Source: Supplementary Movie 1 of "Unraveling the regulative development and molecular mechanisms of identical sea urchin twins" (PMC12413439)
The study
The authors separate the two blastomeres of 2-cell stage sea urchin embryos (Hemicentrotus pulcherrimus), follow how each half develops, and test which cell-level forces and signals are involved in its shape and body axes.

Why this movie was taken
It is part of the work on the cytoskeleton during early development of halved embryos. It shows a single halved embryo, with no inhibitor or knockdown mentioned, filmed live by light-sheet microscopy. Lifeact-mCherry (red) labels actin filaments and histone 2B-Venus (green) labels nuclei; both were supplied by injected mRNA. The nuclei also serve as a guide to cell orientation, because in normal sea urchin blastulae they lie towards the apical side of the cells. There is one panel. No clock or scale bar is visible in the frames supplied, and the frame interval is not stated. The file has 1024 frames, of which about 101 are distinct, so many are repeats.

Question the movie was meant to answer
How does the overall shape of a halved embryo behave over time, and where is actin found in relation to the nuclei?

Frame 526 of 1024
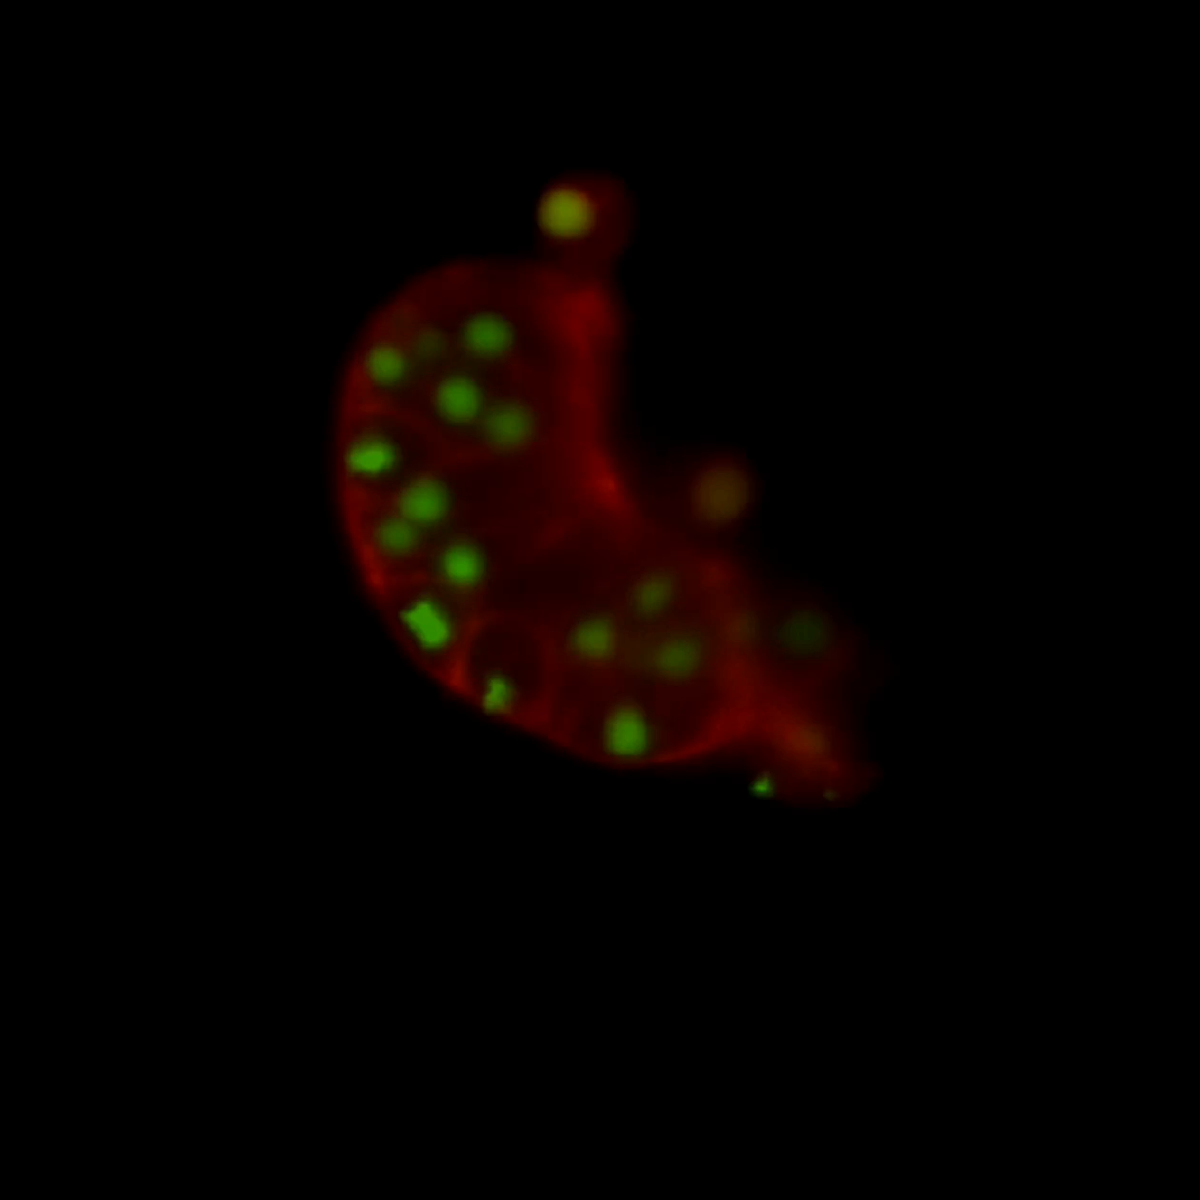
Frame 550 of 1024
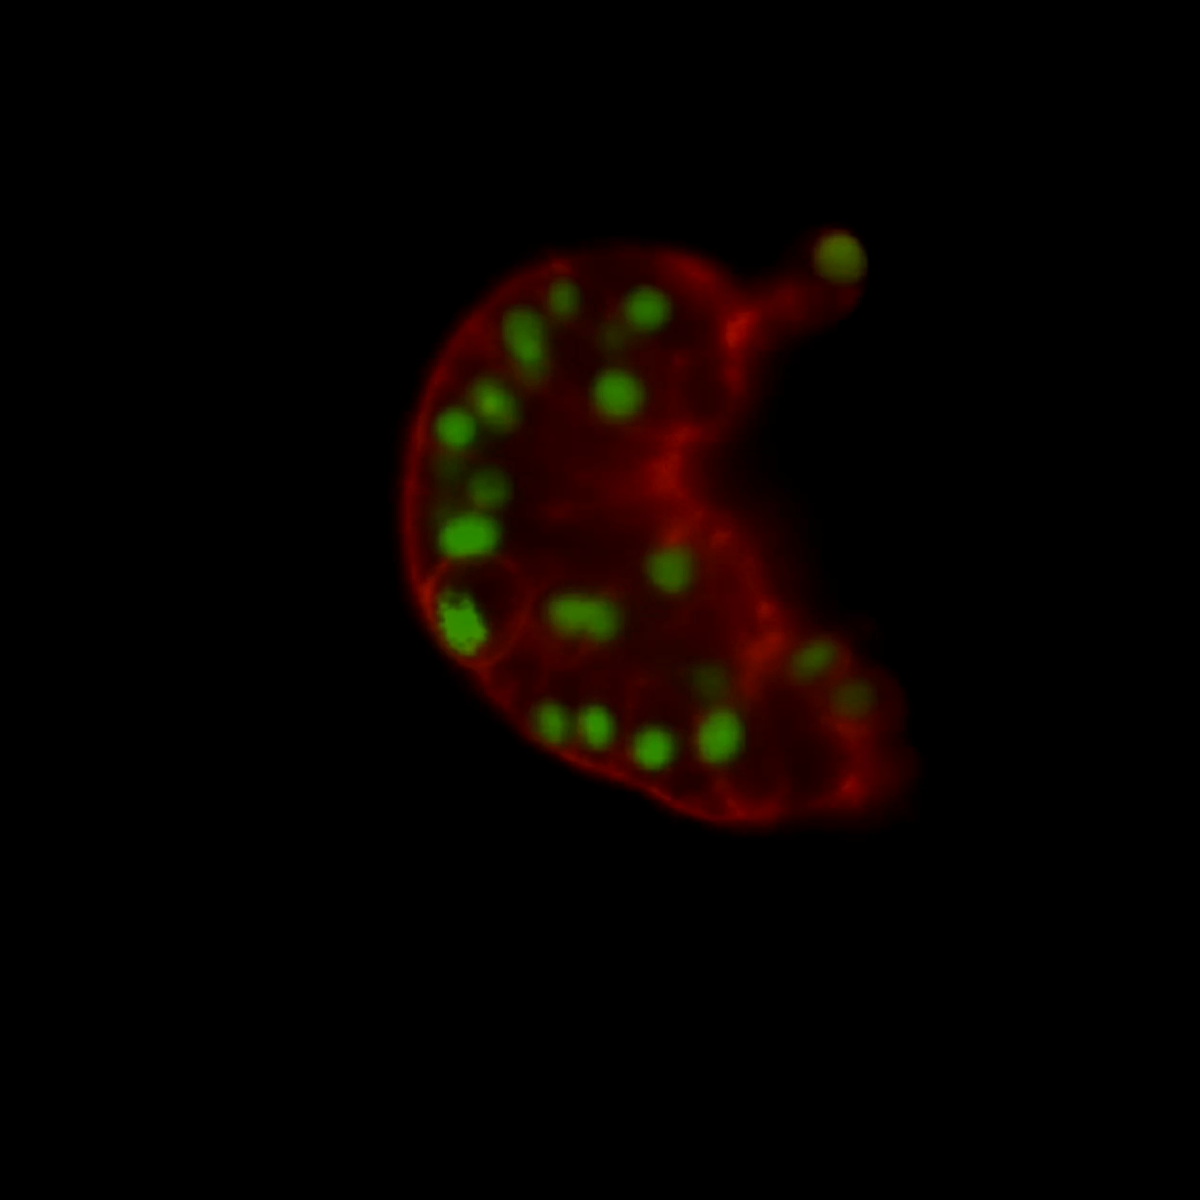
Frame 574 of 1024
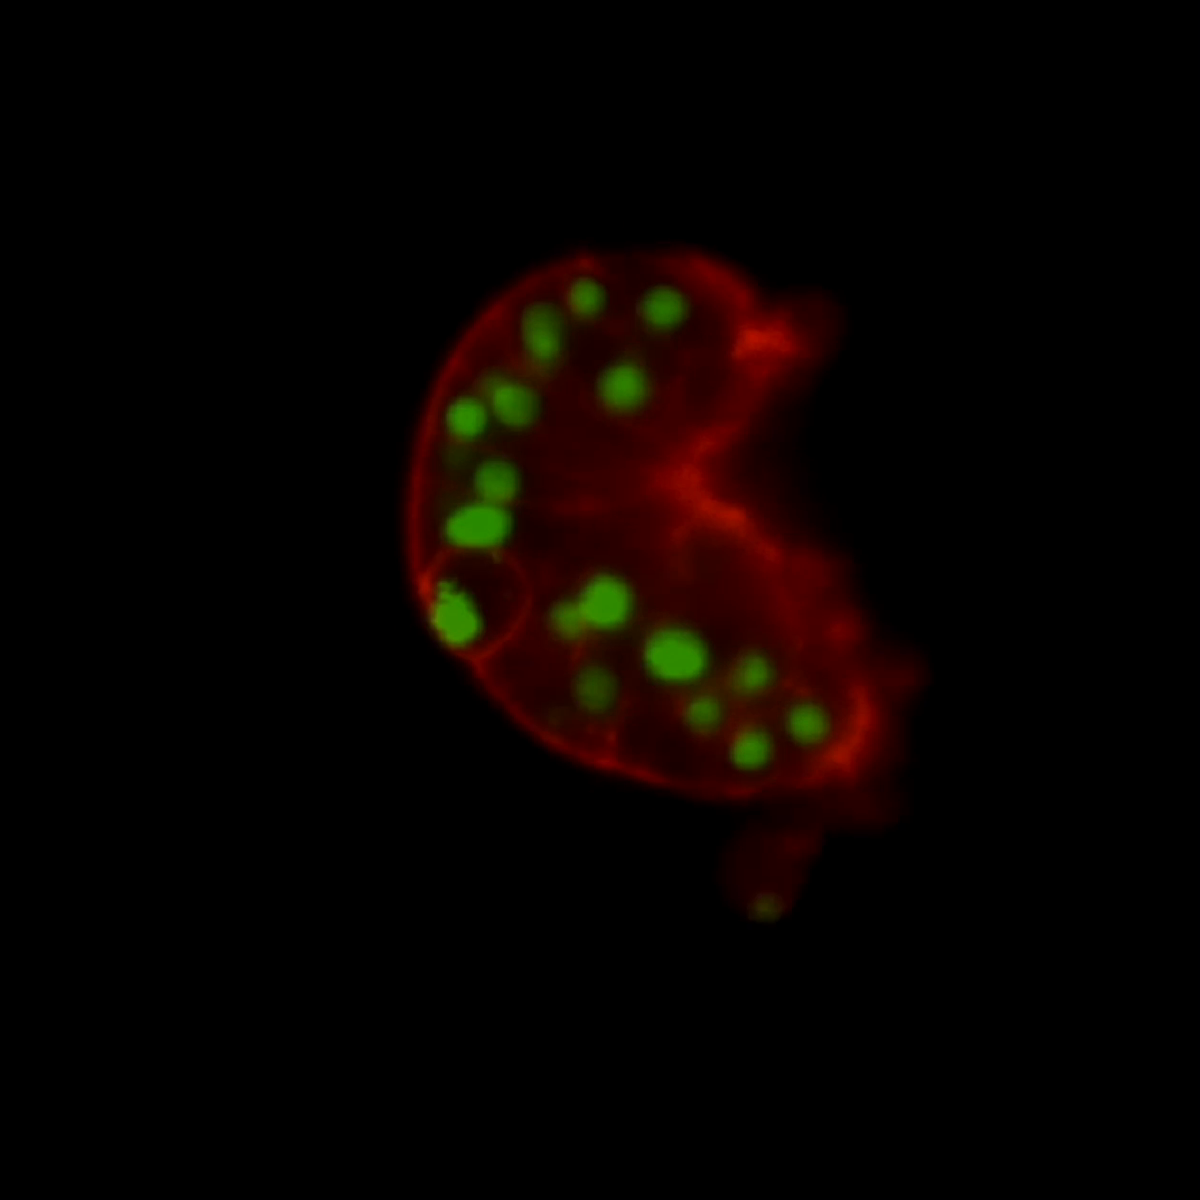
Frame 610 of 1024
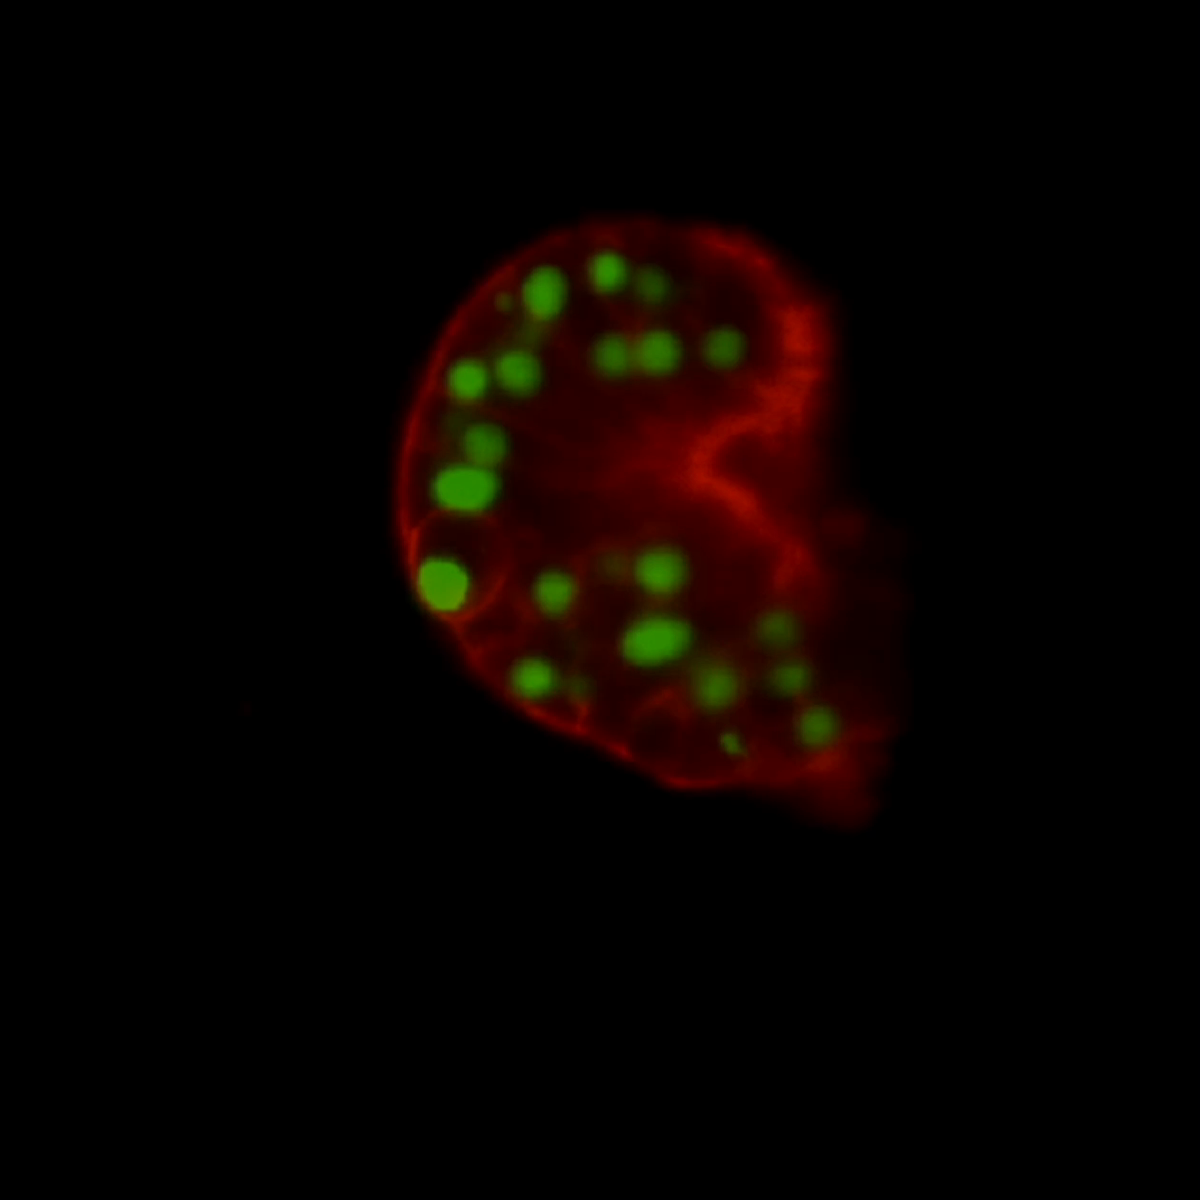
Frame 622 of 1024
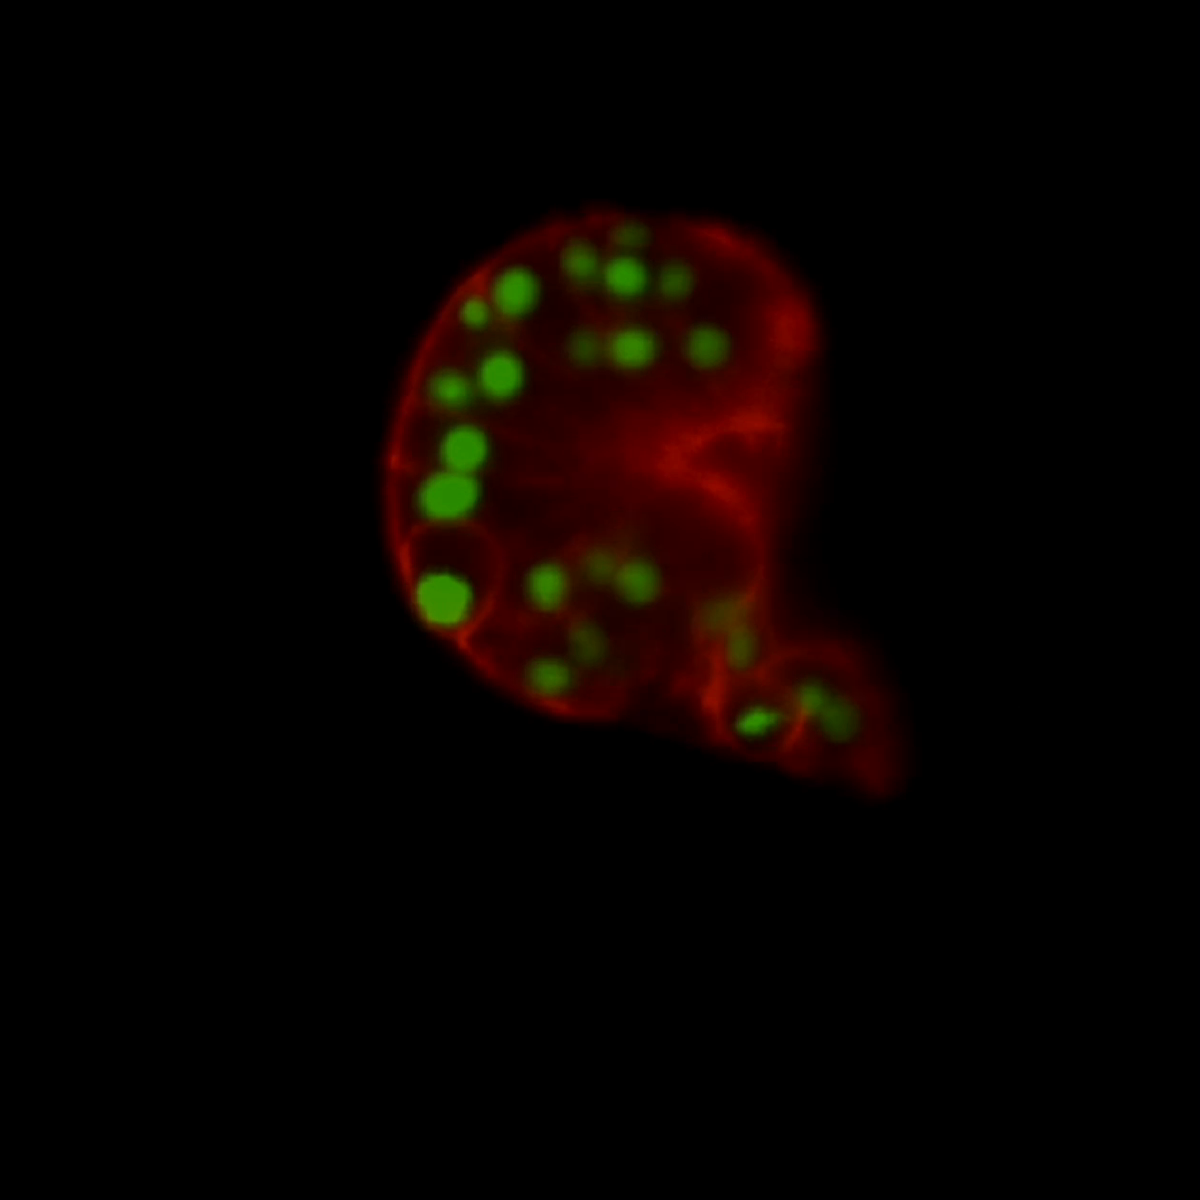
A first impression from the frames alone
The concave face bends before its F-actin band becomes strong. Seen: by 487-513 the inner face is already hollowed, then angular, while Lifeact there is still thin or diffuse. The bright, continuous V-shaped band appears only from about 550 and is strongest near 590-610 (notes: about 1.3 times the convex cortex at 526, 1.6 at 610). Inference: basal actin may reinforce or follow the bend rather than start it. Apical expansion, cell-height change, adhesion or crowding could begin the curl, with basal contraction finishing it. This order matters for any model in which basal actomyosin drives closure. Caveat: depth shifts and rising Lifeact signal affect apparent timing.

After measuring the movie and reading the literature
Shallow hollow precedes the strong inner actin band
In one half sea urchin embryo the inner face makes over a third of its bend before its bright actin band appears, but weaker actin enrichment starts at the same time as the bend, so the movie does not show that bending begins without actin.

What cannot be tested comes first. This is one half embryo in one plane. There is no second Lifeact movie, myosin reporter, ablation or 3D stack, so cause is untested; Movie 2 has no actin label.

A halved sea urchin embryo forms a flat sheet, then a cup, then a sphere, with the basal cell faces lining the hollow. The first reader proposed that this face bends before its F-actin band is strong, and that actin may follow the bend.

The order is partly real. With the notch placed by hand, bend rises from 9-22 degrees at frames 417-455 to 55-60 at 491-503, while Lifeact along the concave face stays level with the outer cortex (0.90-1.02). The bright V comes later: 1.18 at 551, 1.45 at 563, 1.59 at 601. Heavy blurring keeps that late rise. By 491-515 the bend has made 37% of its rise and the actin ratios 11-23%. At a quarter of the rise, bend leads in 120 and 119 of 120 placement jitters for the two wide-window ratios.

The reading 'bend without actin' is not shown. In 5 of 5 time points from 467 to 515, three of four actin ratios already exceed every earlier value, at the same time points as the bend. Near the notch the lead is unresolved (84 and 103 of 120). At half-rise it is marginal in one ratio and unresolved in three, and at three quarters it is gone. Notch/cytoplasm rises before the bend. The optical section also shifts at 515-527, inside the critical window.

The source paper holds the better test. It stages strong basal actin to cup-to-sphere, and cytochalasin D from the flat stage stops all halves at cup; in review the authors repeat that the cup is reached. That fits actin as a finisher. Yet blebbistatin halves are still flat when controls are cups, so myosin seems to matter early, whereas the ROCK inhibitor causes no delay. Figure 4 draws basal actomyosin at flat-to-cup, more than the movie or the cytochalasin result shows. Losing tetraspanin or ZO-1 leaves most halves flat, which makes adhesion a candidate initiator.

Nearest outside work is the zebrafish optic cup, where basal constriction coincides with bending. Best account, for this embryo only: hollowing and weak basal enrichment start together, the bend gains more at first, and strong basal F-actin accompanies deepening and closure (about 55%). Bending first with actin in response stays possible (17%). The ordering is largely implicit in the paper, so interest is low.

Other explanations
1. Basal actomyosin drives the bend from the start, weak signal being enough (about 20%). For: simultaneous onset in 3 of 4 ratios; blebbistatin delay. Against: cytochalasin D halves reach the cup; the ROCK inhibitor Y27632 shows no delay (±0 h), though ROCK is only one route to myosin. Lifeact does not report tension.
2. The early lead is produced by a changing section or rotation (about 20%). For: section change and non-monotonic bend at 515-527; soft notch tissue before it; L-shaped notches at 169-205 that vanish by 341-391. Against: the bend rise at 467-503 precedes that change. Only 3D stacks could settle it.
3. The band is only geometric packing of basal cortex into converging cell bases or overlap in depth (about 5% as sole cause; may contribute to all). For: converging basal ends. Basal area was not measured.
Apical expansion, crowding and septate-junction adhesion as initiators: untested by this movie. Tetraspanin and ZO-1 knockdown leave most halves flat, so adhesion is a candidate.

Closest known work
Nearest: PMC12413439 (source, opened): same embryo and band, staged to cup-to-sphere; a cup forms under cytochalasin D. Left as new: only a timed ratio and bend curve from one embryo, showing simultaneous onset and unequal early amplitude.
PMC5110244 (passages read): zebrafish optic cup bends towards its basal side; basal constriction coincides with acute bending and blebbistatin delays folding. Differs in cell-level measurement and ECM attachment.
PMC7480841 (passages read): fly wing disc, basal actomyosin generates the bend and ECM maintains it; the opposite order to the reader's.
PMC8896829 (passages read): fly mesoderm, actomyosin needed early and dispensable later; apical, opposite order.
PMC9325501 (passages read): same species, F-actin polarity at gastrulation; a different process.
PMC9742543, PMC5576072, PMC12756454: search openings only, not opened.

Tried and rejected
Automated mask and convex-hull notch: caught debris and flaps. Two scripts failed or returned nothing. Cross-correlation for lag: broad, 0.92-0.94 at lags -1 to +1, dominated by the shared trend. My own earlier conclusion that no lag exists at all: withdrawn, since a check shows a wide-window lead at 25% of rise. Defocus as sole cause of the late band: rejected. Saturation: rejected. Movie 2 as replicate: no actin label. Not possible here: 3D lag, myosin reporter, ablation, acute blebbistatin, second embryo. Searches found no direct precedent in halved embryos besides the source.

